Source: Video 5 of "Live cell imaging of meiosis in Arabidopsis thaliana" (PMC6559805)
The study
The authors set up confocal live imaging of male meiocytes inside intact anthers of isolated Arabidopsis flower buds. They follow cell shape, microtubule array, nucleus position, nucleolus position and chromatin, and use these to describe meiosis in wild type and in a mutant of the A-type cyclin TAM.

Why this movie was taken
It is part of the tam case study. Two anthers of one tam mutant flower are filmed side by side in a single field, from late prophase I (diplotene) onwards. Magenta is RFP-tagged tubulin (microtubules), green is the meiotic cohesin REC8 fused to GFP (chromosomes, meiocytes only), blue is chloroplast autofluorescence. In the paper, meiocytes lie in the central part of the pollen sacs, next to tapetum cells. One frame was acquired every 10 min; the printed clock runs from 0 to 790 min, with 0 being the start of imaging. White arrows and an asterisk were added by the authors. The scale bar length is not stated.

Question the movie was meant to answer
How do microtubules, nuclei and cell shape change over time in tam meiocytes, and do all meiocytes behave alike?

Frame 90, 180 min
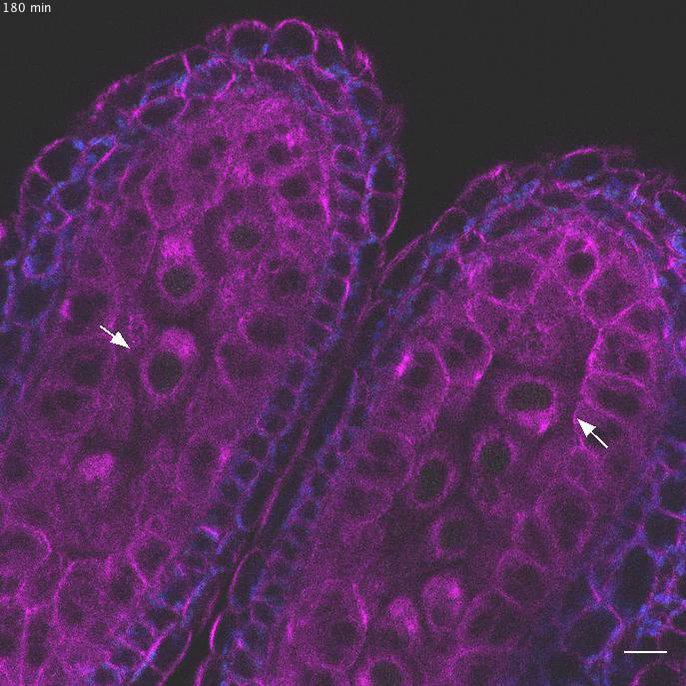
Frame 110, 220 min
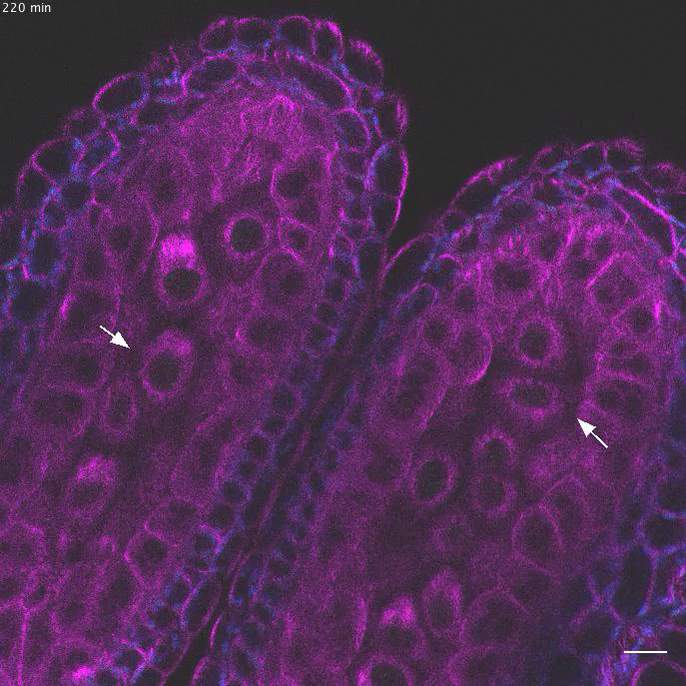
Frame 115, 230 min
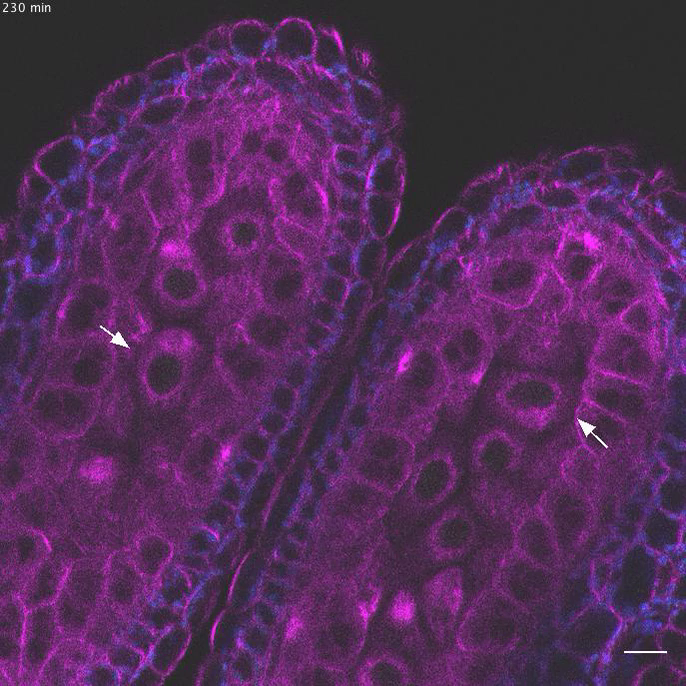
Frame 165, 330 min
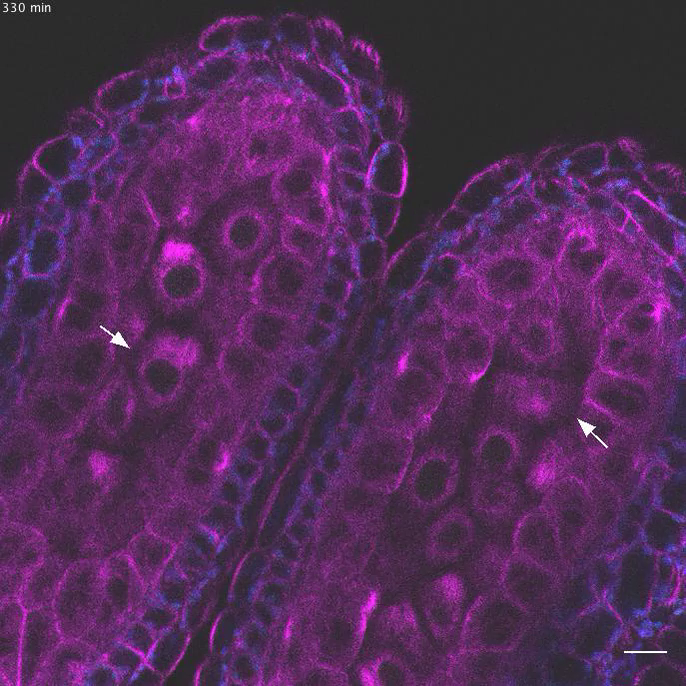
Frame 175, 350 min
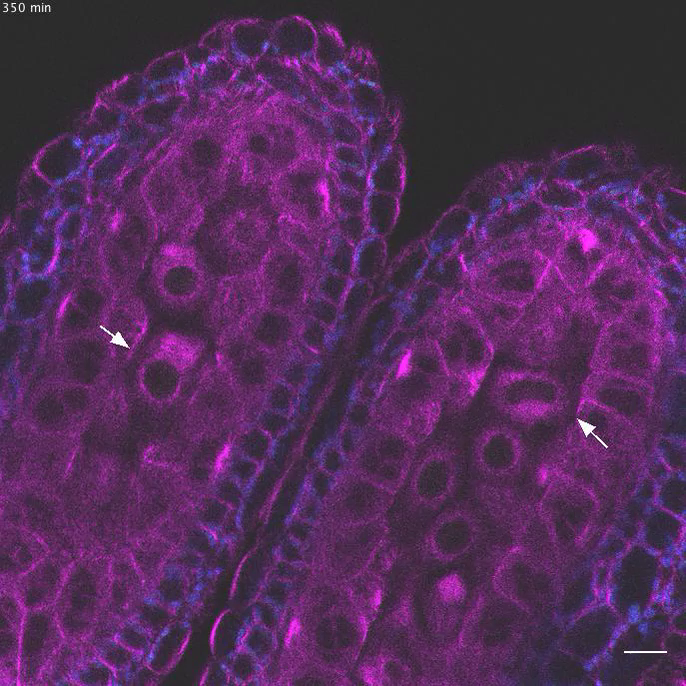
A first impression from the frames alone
Caps look like ordered blocks of parallel bundles beside the nuclear ring, not simply thickened perinuclear rims. Seen: the tip-ward cell's cap has a fairly flat outer edge, and at 150-220 and 380 min fine striations run toward the nucleus. A thinner ring still encloses the nucleus, and the cap is often much brighter than that ring. Known: plant cells can nucleate microtubules on existing microtubules through augmin and gamma-tubulin. Inference: caps may be half-spindle or half-phragmoplast arrays built by self-amplifying nucleation in the cytoplasm. This would make them a separate structure from the ring.

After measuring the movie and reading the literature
Extra microtubule blocks beside mutant nuclei, already reported
In some plant meiocytes lacking the cyclin TAM, a dense block of microtubules forms beside the still-intact nucleus as well as the thin ring around it, and the source paper already reports and draws this as an ectopic spindle- or phragmoplast-like array.

What fails first: no marker in these movies reports microtubule polarity, nucleation or overlap, so the proposed mechanism is untested. Parallel order was tested and did not pass: 0 of 22 acquisitions of the tip-ward cap differ significantly from random patches, although 200 and 220 min look striated and reach the coherence of true spindles. With a fixed box, 13 of 26 acquisitions are aligned with the nucleus, not more than chance (p=0.21), and the outer edge is flat in 2 of 7.

What is seen is a block of microtubules beside an intact nucleus. Wild-type male meiocytes build a crescent, then a ring around the nucleus, then, after envelope breakdown, a spindle. In this tam movie 3 of 7 meiocytes with the nucleus in section carry a clear extra block at 410 min and 4 carry only a ring. In the tip-ward cell tubulin is even around the nucleus at 90-120 min; a cap appears at 130-140 min, is mostly about two to three times and once 4.8 times as bright as the opposite rim, and fades to equal brightness at 420 min. The marked cell is weak and diffuse for hours, then condenses into two lobes beside a closed thin ring.

Is the block separate from the ring? In two cells the two are resolved by a dip: the marked cell at 400-430 min and the bottom cell of Video 4 at frame 811. In the tip-ward cell the cap grades into the rim. A thick shell cut off-centre is unlikely, because the nucleus beside the block is a full dark disc, but no volume is available to exclude it.

The block recurs in the other tam movie, in 4 of 9 meiocytes, where one saturated rectangular block shrinks shortly before a spindle is present. Late-prophase wild type in Video 3 has near-even rings; earlier it has thin crescents. Video 2 was only inspected.

The source paper reports this. It describes the arrays in text, draws the block of parallel bundles and the two-lobed form, defines it as a tam microtubule state and landmark t7, plots how long it lasts, and marks it with arrows in this very movie. It finds it in 45.8% of cells, in line with the small counts here.

The finding is therefore a largely correct re-reading of a published result. What is left as new is a speculation on augmin, which needs gamma-tubulin, EB1 and MAP65 reporters in tam.

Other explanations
1. Tangential cut through a thick continuous shell (5-7%). For: single plane, focus varies, no volume, usually no gap. Against: full dark nuclear disc beside the block (3 of 3 clear Video 5 cells); cap peak farther out than the opposite rim; ring and block resolved in 2 cells.
2. Retained or exaggerated wild-type half moon (10-15% as the origin of the block, not as its mature form). For: wild type is one-sided at A5 (median sector ratio 1.30-1.31, highest 1.77). Against: in the one cell followed from before its cap, the tip-ward cell, the array is ring-like at 90-120 min, though the plane differs at 60-80 min; wild-type crescents hug the nucleus.
3. Dense cytoplasm or soluble tubulin in the wide side of an eccentric cell (5%). For: the marked cell's early cap is diffuse. Against: later sharp-edged lobes and saturation while the surrounding cytoplasm darkens.
4. Striations are pixel or compression texture: not excluded, 0 of 22 acquisitions significant.
(1 and 3 are alternatives to the best explanation; 2 and 4 qualify parts of it, so the numbers need not sum to 100.)

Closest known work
Nearest: PMC6559805 (opened; the source). Same movie, cells, structure and reading. Left as new: only the intensity measurements here and the untested augmin idea.
PMC3084865 (opened, passages): separase rsw4 meiocytes form asymmetric, partly phragmoplast-like arrays, but after telophase II, not in prophase.
PMC4234643 (opened, word search): tam loss- and gain-of-function; no microtubule result found in its text.
PMC2887465 (not opened, abstract): TAM in the meiosis I to II transition; no array in the abstract.
PMC10284841 and PMC6959987 (not opened, abstracts): branching nucleation in Xenopus and Drosophila systems; analogy only.
Two recalled papers on CDKA;1 and B-type cyclins in microtubule control were not found in the open set.

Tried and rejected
Striation coherence against random boxes, with spindles as positive control: 0 of 22 acquisitions significant. Fixed-box repeat: 13 of 26 aligned, p=0.21. Better-looking alignment in the 140-270 min subset rejected as post hoc, since 40% of random boxes lie in that range. Outer-edge straightness: 2 of 7. Axis dip for the tip-ward cell: no real gap in 8 of 8 profiles. Tip-ward values at 60-80 min discarded because the nucleus is out of section. Automatic 'uncapped' seeds: some missed a ring centre; only ring-centred ones are used as controls, and the off-target maximum (1.37) is reported. Saturation makes Video 4 cap values lower bounds. Wild-type red is weaker and bleached, with compression texture in nuclei, so only ring symmetry is compared. First wild-type script ran out of memory, redone. Cell counts are by eye on single frames.

